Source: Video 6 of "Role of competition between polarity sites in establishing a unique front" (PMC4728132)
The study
The authors ask how a budding yeast cell ends up with one front, the cortical site rich in the GTPase Cdc42 where a bud grows. They compare two ideas: that clusters of polarity proteins compete for a shared pool, or that one cluster captures a stabilizing factor. They film polarity markers in normal cells and in mutants meant to alter protein exchange between membrane and cytoplasm.

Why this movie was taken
It follows a polarity marker and a septin together in an rdi1Δ diploid (strain DLY14535, also rsr1Δ). rdi1Δ lacks the only yeast Rho-GDI, which helps Cdc42 leave membranes; rsr1Δ removes the bias of polarity towards inherited landmark sites. Left panel: Bem1-GFP, a scaffold protein marking polarity clusters. Right panel: Cdc3-mCherry, a septin; septins form rings at polarity sites and structures at the mother-bud neck. Both are inverted maximum-intensity projections (darker means more signal). Cells were filmed after release from hydroxyurea arrest. Clock in h:min:s, 00:00:00 to 00:21:45 over 30 frames, about 45 s apart. No scale bar is given.

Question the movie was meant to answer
Where and when do Bem1 and the septin accumulate in this mutant, and how do the two signals at each site relate over time?

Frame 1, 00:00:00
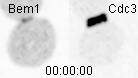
A yeast cell chooses its bud site by concentrating GTP-Cdc42 in one cortical patch. Bem1 drives this by linking Cdc42-GTP to its activator, Cdc24, so active Cdc42 promotes activation of its neighbours. Because the patch draws on cytoplasmic protein, clusters can compete until one remains, and Cdc42 then directs septins to form a ring around it. In this rdi1Δ rsr1Δ cell, the GDI no longer extracts Cdc42 from membranes, which should slow its exchange, and landmark bias is gone. The test is whether clusters still resolve to one, and whether septins arrive only at a winning site or at several.

At the start, the cell is finishing its previous division and has not visibly repolarized. Cdc3 is packed into a dense band across the neck with the adjoining cell, the old septin structure; its signal is saturated, so I cannot tell an intact collar from split double rings. Bem1 is mostly spread through the cytoplasm, with a small, weak accumulation at the neck, stronger toward one side. In other yeast, Bem1 visits the neck around cytokinesis, so this is probably a division pool rather than a new front. Neither marker has a distinct cluster elsewhere on the cortex.

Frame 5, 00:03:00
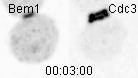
The cell is going through cytokinesis, and Bem1 is now concentrating at the division site. Bem1 climbs at the neck from frame to frame, forms a compact bar by 00:01:30, peaks at 00:02:15 at roughly three times its starting signal, and is already weaker at 00:03:00. This bar lies inside the wider septin-bounded zone, as expected for transient recruitment to the division plane. In other yeast, Boi1/2, held at the neck by Nba1 and Fir1, anchor Bem1-Cdc24 there during cytokinesis (PMC7409549); what recruits it here is not shown.

Cdc3 now shows a paler seam between two parallel bands joined at the neck edges, the pattern of a split double ring seen side-on. The earlier saturation could have hidden this gap, so the frame dates when the split became visible, not necessarily when it happened. Known work places septin splitting at mitotic exit, with division machinery between the rings.

A faint Bem1 patch on the cortex away from the neck rises slightly above the cytoplasmic mottle at 00:03:00. It could be the start of repolarization, but one frame cannot establish that. Cdc3 has no second site.

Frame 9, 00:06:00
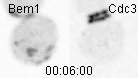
The cell is now repolarizing: Bem1 leaves the division site and assembles several clusters on the half of the cell away from the neck. The neck bar fades sharply within 45 s and leaves a weak remnant. Meanwhile one distal cluster, at the place of the faint patch seen at 00:03:00, becomes clear at 00:03:45 and persists, changing shape from frame to frame. Patches along the far flank follow from 00:04:30. On the opposite side, a broad faint zone is present from 00:03:45, and a small spot is distinct there by 00:06:00.

Positive feedback probably amplifies Cdc42-GTP at several places, with no winner yet. Some patches could be parts of one broad, uneven domain. The adjoining cell also gains Bem1 beside the neck.

Cdc3 has not reached any new site, so Bem1 clustering precedes visible septin recruitment. The old double ring is dimmer and better resolved, consistent with disassembly, though bleaching may contribute.

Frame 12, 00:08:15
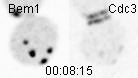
The cell has sharpened its diffuse polarity patches into four compact Bem1 clusters, and none has yet been eliminated. The central cluster condenses first and is intense by 00:07:30. Along the flank, neighbouring patches merge into a bar that contracts to a spot, while a separate patch beside it strengthens mainly in the last 45 s. The small fourth site shifts inward, or is replaced by a nearby one, then also brightens. This condensation fits Bem1-Cdc24 positive feedback, with local merging or short-range competition. Smaller sites keep growing beside a larger one, so supply is probably not yet limiting, though saturation hides changes in the strongest cluster.

The adjoining cell concentrates its Bem1 at one side of the neck, while the other side fades.

Septin recruitment begins before any winner emerges. A small Cdc3 speck appears at the central cluster at 00:06:45, about three minutes after that cluster became clear, and it is still there at 00:07:30 and 00:08:15. Fainter Cdc3 joins both flank clusters by 00:08:15, close to background, while the fourth site has none that lasts. This order follows the order in which Bem1 condensed, as expected if Cdc42-GTP recruits septins. The old rings keep dimming.

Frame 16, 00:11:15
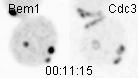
The cell's polarity clusters are now competing, and the former leader loses: the central Bem1 cluster fades steadily from 00:08:15 and is gone by 00:10:30. The upper flank cluster grows meanwhile, so bleaching cannot explain the loss. The lower flank cluster dwindles from about 00:09:00, while the small fourth site weakens by about a third by 00:10:30, then recovers to nearly its former level within 45 s. Losing ground is therefore reversible at a small site. Redistribution through a shared cytoplasmic pool probably drives this, even without the GDI.

Septin recruitment strengthens at several sites. Cdc3 builds up at both flank clusters and forms a faint ring around the fourth Bem1 spot. The central site, first to gain Cdc3, never holds more than a speck, which still strengthens slightly as its Bem1 falls and then disappears with it. At the lower flank too, Cdc3 rises as Bem1 falls, so septins do not guarantee Bem1 retention. They may lag behind Bem1, or bring in Cdc42 inhibitors: in other yeast, septins reduce Cdc42 activity through its GAPs (PMC3730058).

The old septin rings hinge apart as the cells separate, and the neighbour gains Cdc3 beside its own Bem1 cluster.

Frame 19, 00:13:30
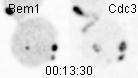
The cell's weaker polarity sites keep losing Bem1 while their septins stay or grow, so the two markers are now uncoupled. At the isolated fourth site, Bem1 holds until 00:12:00, then shrinks to a faint spot; its Cdc3 ring thickens into an uneven arc, mostly in the last 45 s. The lower flank cluster also loses Bem1, while its Cdc3 dips and recovers, with no clear net trend. The upper flank cluster remains dominant, and Cdc3 builds around it with a paler interior, consistent with a ring forming around active Cdc42.

This favours competition for polarity proteins as the main trend, although saturation hides whether the leader gains what the losers shed. Septins probably turn over more slowly than Bem1, or recruit Cdc42-inactivating GAPs that weaken the smaller sites; timing alone cannot separate these.

The neighbour's Cdc3 condenses into a thick band at its strong Bem1 cluster as both old rings dim, perhaps recycling septin subunits. Neither cell shows a definite bud.

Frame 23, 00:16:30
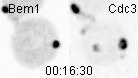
The cell has resolved its competition to a single front: only the upper flank site keeps Bem1. The lower flank cluster is faint at 00:14:15 and gone by 00:15:00, while the isolated fourth site leaves a trace at 00:15:00 that disappears by 00:15:45. As they vanish, the winner's Bem1 footprint grows by about a third despite its saturated core, which fits capture of what the losers release. So losing the GDI does not prevent a single winner here, probably because Bem1 complexes and some Cdc42 still exchange through the cytoplasm; in other yeast, cortical Bem1 recovers from bleaching with a half-time near 9 s (PMC7409549).

Septins follow Bem1 out, but late and unevenly. Cdc3 at the lower flank is still clear at 00:15:00, then nearly gone by 00:16:30; at the fourth site it persists as a smaller patch without detectable Bem1. Septins therefore outlast their polarity cue without rescuing it. Subunits may be recaptured by the winner, where Cdc3 strengthens around a paler centre, consistent with a maturing ring.

The old septin ring keeps dimming, strongest at one end. The separating cell turns, which carries both markers at the winning site round toward the cell's outline, so this shift is not evidence of a bud.

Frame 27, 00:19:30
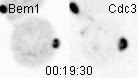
The cell keeps its single front and clears the septins left at the losing sites. Cdc3 at the isolated fourth site declines steadily from 00:16:30 to a near-background trace at 00:19:30, and the last speck at the lower flank is gone by 00:18:00. No Bem1 cluster re-forms at either place. Cdc3 assemblies that outlived their Bem1 are therefore temporary, probably because subunits leave without continued Cdc42-GTP input.

At the winner, Cdc3 thickens and its pale centre narrows, consistent with a maturing ring seen obliquely. Bem1 lengthens along the cortex, becomes uneven at 00:18:45 and shows two lobes at 00:19:30, perhaps a widening patch with a depleted middle, but one frame cannot establish this. The site does not move farther outward, so budding there remains unproven.

In the neighbour, Bem1 moves slightly farther outward than Cdc3. A bud tip leaving its septin collar could do this, but the difference is tiny and the edge of the view cuts into the cluster. The old septin ring on the main cell stays visible as a faint full-length band until 00:18:45.

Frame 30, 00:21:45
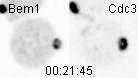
The cell may be starting to push out a bud at its single front. The two-lobed Bem1 pattern recurs in every frame and its pale middle deepens by 00:21:00, so the middle is truly depleted. At 00:21:45 the whole domain is paler, the two lobes remain and one stays stronger. Compared with 00:19:30, Bem1 lies slightly farther out relative to Cdc3, by at most about a fiftieth of the cell's diameter, while Cdc3 stays in place and its pale centre opens again into a nearly closed ring. Bem1 advancing past a stationary septin ring fits a small bud dome, and in another rdi1Δ cell from the same study Bem1 clusters broaden and pale as buds emerge. The shift is too small to prove budding, and no bud outline is resolved.

The Bem1 dimming probably reflects spreading over a larger membrane or septin- and GAP-based negative feedback on Cdc42, which is known in other yeast (PMC3730058); bleaching may contribute, and the neighbour's saturated cluster cannot rule it out.

No rival Bem1 cluster returns, and both old septin rings persist only as faint traces. In this rdi1Δ cell, several sites recruited Bem1 and then septins, yet one front won, and septins at losing sites disappeared after Bem1.

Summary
A yeast cell makes one bud by letting Cdc42 clusters, scaffolded by Bem1, amplify themselves and compete, while septins assemble around them. Here Bem1 first marks the division site, peaking at 00:02:15, beside a septin double ring. It then leaves the neck and builds several distal clusters from 00:03:45, sharpening into four by 00:08:15. The central cluster is gone by 00:10:30, the lower flank cluster by 00:15:00 and the isolated fourth by 00:15:45, leaving one front at the upper flank. Cdc3 first appears at the central site at 00:06:45, faintly at both flank sites by 00:08:15 and clearly at three sites by 00:11:15, and lingers at losing sites until about 00:18:00–00:19:30. At the winner it matures into a ring, and Bem1 there becomes two-lobed and slightly outward of it, possibly as a bud begins. Losing the GDI therefore did not prevent resolution to one front here, probably because polarity proteins still exchange through the cytoplasm. The outcome varies: another rdi1Δ cell in the same study (Video 7) keeps two sites and buds from both.

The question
The movie answers this clearly for the sequence in one cell, and only partly for its cause. Bem1 clusters form first (00:03:45–00:06:00, without new Cdc3), and septins follow about three to four minutes behind Bem1 at the central and flank sites, before a winner exists (00:06:45–00:11:15). The signals then diverge: losing sites shed Bem1 while Cdc3 stays or grows (00:11:15–00:13:30), and Cdc3 persists without detectable Bem1 at 00:16:30 before fading. Only the winner keeps both through 00:21:45. Septin recruitment thus neither requires victory nor guarantees survival. The same study's septin movie not described as rdi1Δ (Video 4) is the useful comparison: two Bem1 clusters coexist there for only about two to three minutes, and Cdc3 builds only after one has won. Here rivals coexist for about ten minutes. Septins probably reach several sites because slow competition gives them time, not because they arrive unusually early. This compares one cell with one cell. Saturation limits how much of the losers' Bem1 can be traced to the winner, though its footprint grew by about a third as the last two vanished.

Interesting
1. The central cluster was an early leader and the first site to gain Cdc3, yet it lost first and never held more than a speck of Cdc3. Neither early Bem1 strength nor early septin arrival decided the winner here; negative feedback or local stabilization may matter. The loss is certain, though saturation makes its ranking less so. Unsaturated imaging of many cells would test whether early Bem1 or Cdc3 predicts survival.

2. At the fourth site, Bem1 dipped, recovered almost fully by 00:11:15–00:12:00, then declined for good as Cdc3 thickened around it and later shrank to a patch. In other yeast, septins inhibit Cdc42 through its GAPs (PMC3730058), so they could help extinguish weak sites, or they may merely turn over slowly. The order is clear, the cause unknown. Septin or GAP mutants, plus FRAP, could separate these.

3. The neighbour polarized beside the old neck despite rsr1Δ, after Bem1 accumulated on both sides of it. Leftover division-site Cdc42 or Bem1 may seed a front, or this is chance; one partly visible cell gives low confidence. Mapping new sites in many rsr1Δ pairs, with and without RDI1, would test it.

